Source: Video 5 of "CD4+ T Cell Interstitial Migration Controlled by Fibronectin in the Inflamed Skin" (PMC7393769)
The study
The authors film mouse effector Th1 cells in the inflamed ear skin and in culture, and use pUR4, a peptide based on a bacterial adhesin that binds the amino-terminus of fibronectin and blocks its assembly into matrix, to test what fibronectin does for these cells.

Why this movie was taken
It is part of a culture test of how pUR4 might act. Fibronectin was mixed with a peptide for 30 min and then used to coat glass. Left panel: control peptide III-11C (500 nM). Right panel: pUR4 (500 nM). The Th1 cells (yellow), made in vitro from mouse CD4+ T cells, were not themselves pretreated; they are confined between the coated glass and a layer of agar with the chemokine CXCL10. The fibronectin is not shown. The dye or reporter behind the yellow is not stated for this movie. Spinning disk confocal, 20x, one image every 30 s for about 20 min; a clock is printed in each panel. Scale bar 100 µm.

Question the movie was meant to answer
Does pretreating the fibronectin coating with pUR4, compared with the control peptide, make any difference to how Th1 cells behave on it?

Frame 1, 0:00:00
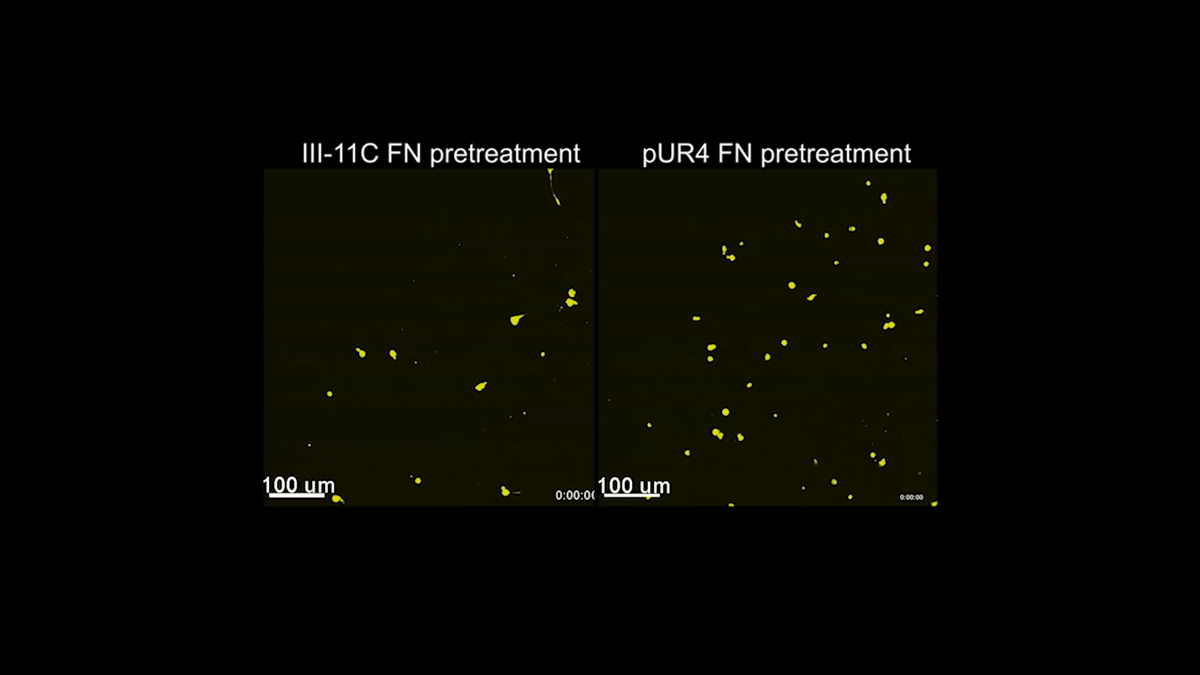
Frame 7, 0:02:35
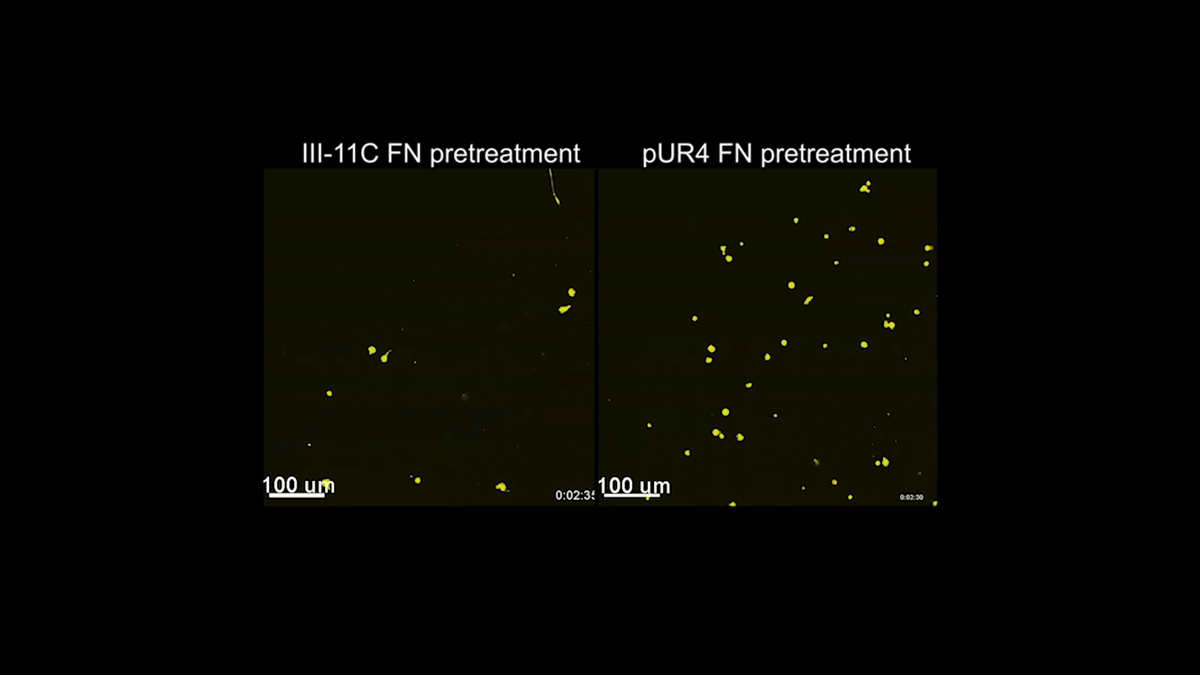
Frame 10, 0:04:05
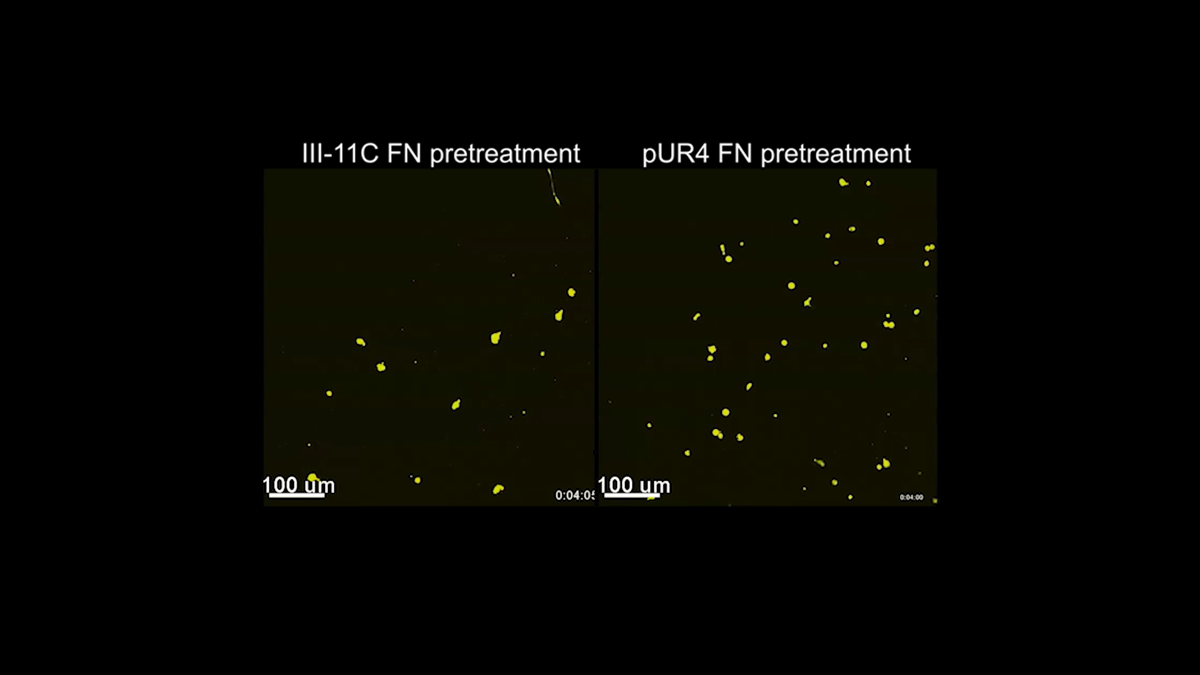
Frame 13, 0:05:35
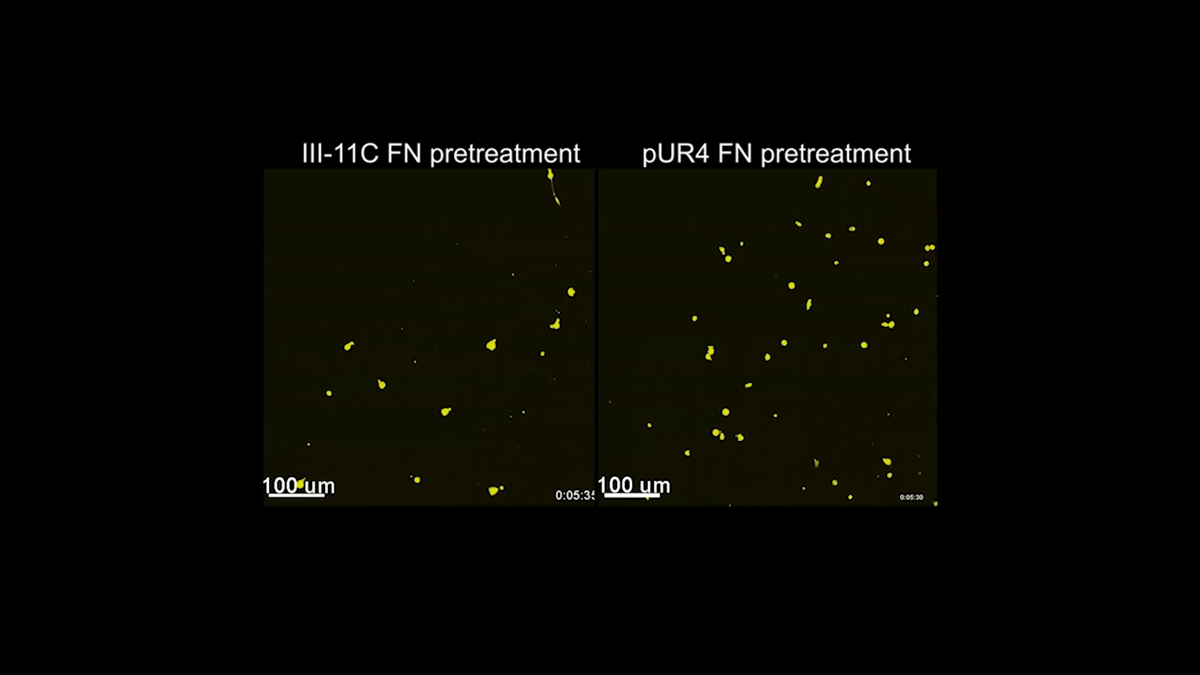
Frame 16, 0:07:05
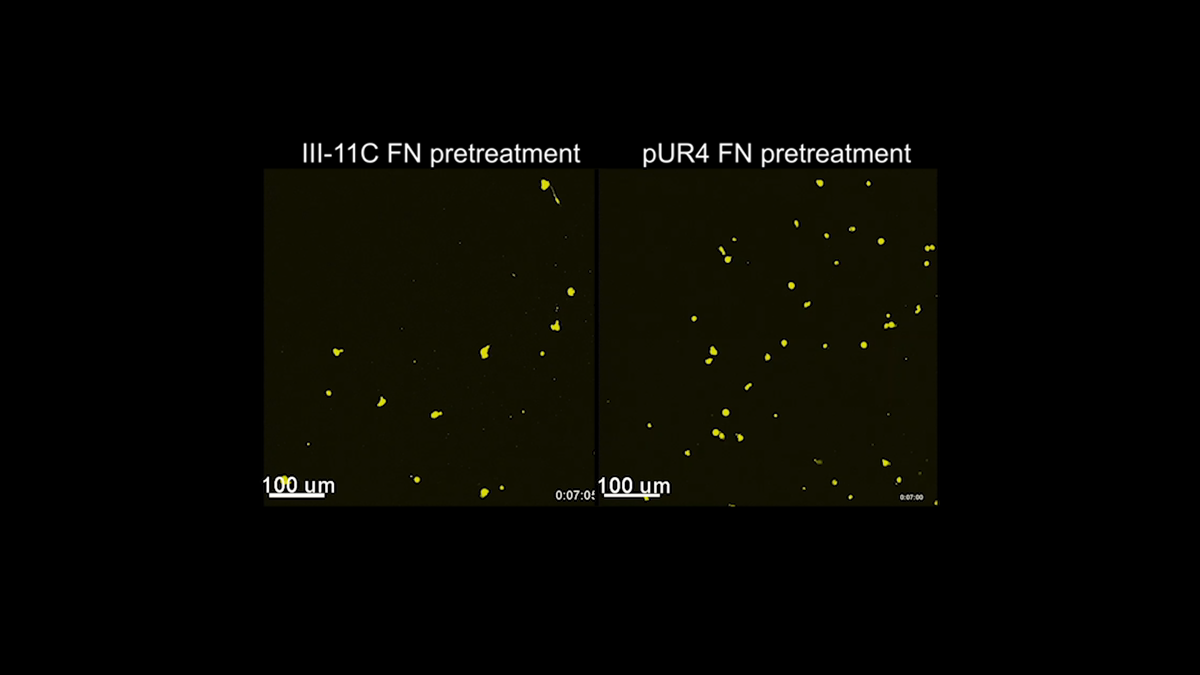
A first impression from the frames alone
A Th1 cell crawls for about 19 min with its uropod anchored, stretching its tail to about 90 µm without release or rupture. Seen: the tail tip holds its place while the body leaves the field at the top, returns, sweeps sideways around the tip and draws away from about 40 to about 90 µm. It rounds briefly near 0:17:35, then re-elongates and advances again. Neighbours on the same coating release their tails within a frame or two. Established: T cell uropods normally detach through myosin contraction and integrin turnover. Inference: front propulsion and rear release are uncoupled in this cell, and it has enough membrane reserve to keep lengthening. The cause could be a sticky patch, a trapped tail under the agar, or a failure of rear contraction.

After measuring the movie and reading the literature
One stuck T cell spins out a long tail
One T cell of six followed on the control coating kept the end of its tail in one place for the whole 19-minute movie while its body came back, swung around and crawled away, drawing the tail out to about 95 micrometres; why the end was stuck was not tested.

What could not be tested comes first. The movie has one colour, no brightfield and no perturbation, so why the tail end is stuck, and whether myosin, integrin or membrane supply is involved, is unknown.

What is seen: in the control half of Video 5, one Th1 cell of six followed is tied to one spot by the end of its tail for the whole movie. The end stays within about 7 µm after correction for field drift. The body is out of view in frames 2-12, comes back, swings round the fixed end and crawls away. The tail is at least 66 µm long at the start, about 50 µm when the body has come back, and 95 µm at the end. It grows in bursts with a pause of about 3 min. It bows when the body turns back and straightens when it leaves. Rounding near frame 39 is real, but happens at frames 25 and 33 too. None of the five neighbours is longer than 35 µm; one of them stays above 28 µm for six successive frames, so quick release is not universal.

Measurements against the first reading: the tethered cell is the slowest of the six (9.6 against 10.5-23.9 µm/min), so front and rear are not shown to be independent. The summed thread signal rises, but the middle and end of the thread dim, so inflow is not proven.

A separate fibre is very unlikely, because the thread changes length with the cell. Local failure of rear detachment is the best reading; integrin-fibronectin adhesion is the likeliest glue, and pinching by agar or a flaw in the glass is the main rival. General loss of rear contraction is less likely, since the tail could shorten.

Video 4 does not repeat the elongation. One cell there holds a 41-43 µm tail for about 22 frames and then shortens it.

The paper uses 'tethered' only for pUR4-treated fibronectin. Figure S3 nevertheless plots this cell's swept thread and track in the control panel, flipped and without comment. Figure S2 shows equal average fibronectin on all coatings. One cell does not weaken a comparison of hundreds.

The nearest known result is that T cells with calpain blocked keep the rear attached and elongate as the front advances; Mst1-mutant T cells grow long uropods, and leukocytes leaving vessels detach late and stretch. What is left is a single extreme, spontaneous example with measured shortening and regrowth. Interest is low.

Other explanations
1. End pinched or glued by agar, a glass flaw or unlabelled debris (about 30%). For: 1 of 6 cells only. Against: nothing visible in this channel. Needs brightfield; not testable here. 2. Cell-intrinsic loss of rear contraction (about 12%). For: same shape as Mst1-mutant or ROCK-inhibited cells in print. Against: the tail shortened from at least 66 to 50 µm when the body returned, so contraction or elastic recoil exists; these two cannot be told apart. 3. Separate fibre that the cell merely touches (under 3%). Against: length changes with the cell, continuous signal in all frames with the body in view but 29 and 41, where it dips at one point and returns. 4. Drift or repeated frames: excluded; drift is shared by the field and tail length is measured inside the cell. 5. A pUR4 effect: not applicable, this is the control panel.

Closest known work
Nearest: PMC2994845 (opened), T cells on ICAM-1: with calpain or calcium entry blocked, the rear stays attached, the front moves on and the cell elongates until the adhesions rupture. Same: fixed rear, moving front, lengthening, slower movement. Differs: inhibitors or siRNA, LFA-1/ICAM-1. PMC4136924 (opened): a fraction of Mst1-hypomorphic CD4 T cells, but no wild-type cells, form long uropods on ICAM-1. Differs: mutant. PMC10431918 (opened): leukocytes leaving vessels in inflamed ear of vehicle-treated mice show delayed uropod detachment and marked elongation. Differs: Lyz2-GFP+ cells, vessel wall. PMC9630475, PMC3808352 (opened): neutrophil uropod retraction defects with elongation. Differs: infected, drug-treated or mutant neutrophils. PMC3153890 (opened): method paper, states rear retraction is needed for motility. PMC9950420 (abstract only): swellings on retraction fibres, a lead not tested. Left as new: one extreme, spontaneous instance in an untreated Th1 cell on control-peptide fibronectin, with measured shortening and regrowth.

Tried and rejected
Withdrawn from my first report: 'only modest loss of crawling speed' (the cell is the slowest of six by body-centre tracking; the earlier 10.6 µm/min of a check came from a mask that could include thread), and Video 4 as a repeat of the event (its cell does not elongate). First length measure used a wrong body anchor and scale; replaced by a check. Video 4 length census caught the scale-bar text, and its trace in a check jumped between cells; replaced by the strict follow of a check. Drift in Video 4 was not corrected, so only its tail length is used. In a check the seeds n3 and n5 are the same cell and are counted once. pUR4-panel spans up to 40 µm belong to an elongated cell close to a round one (a check images) and are not used as tail lengths.

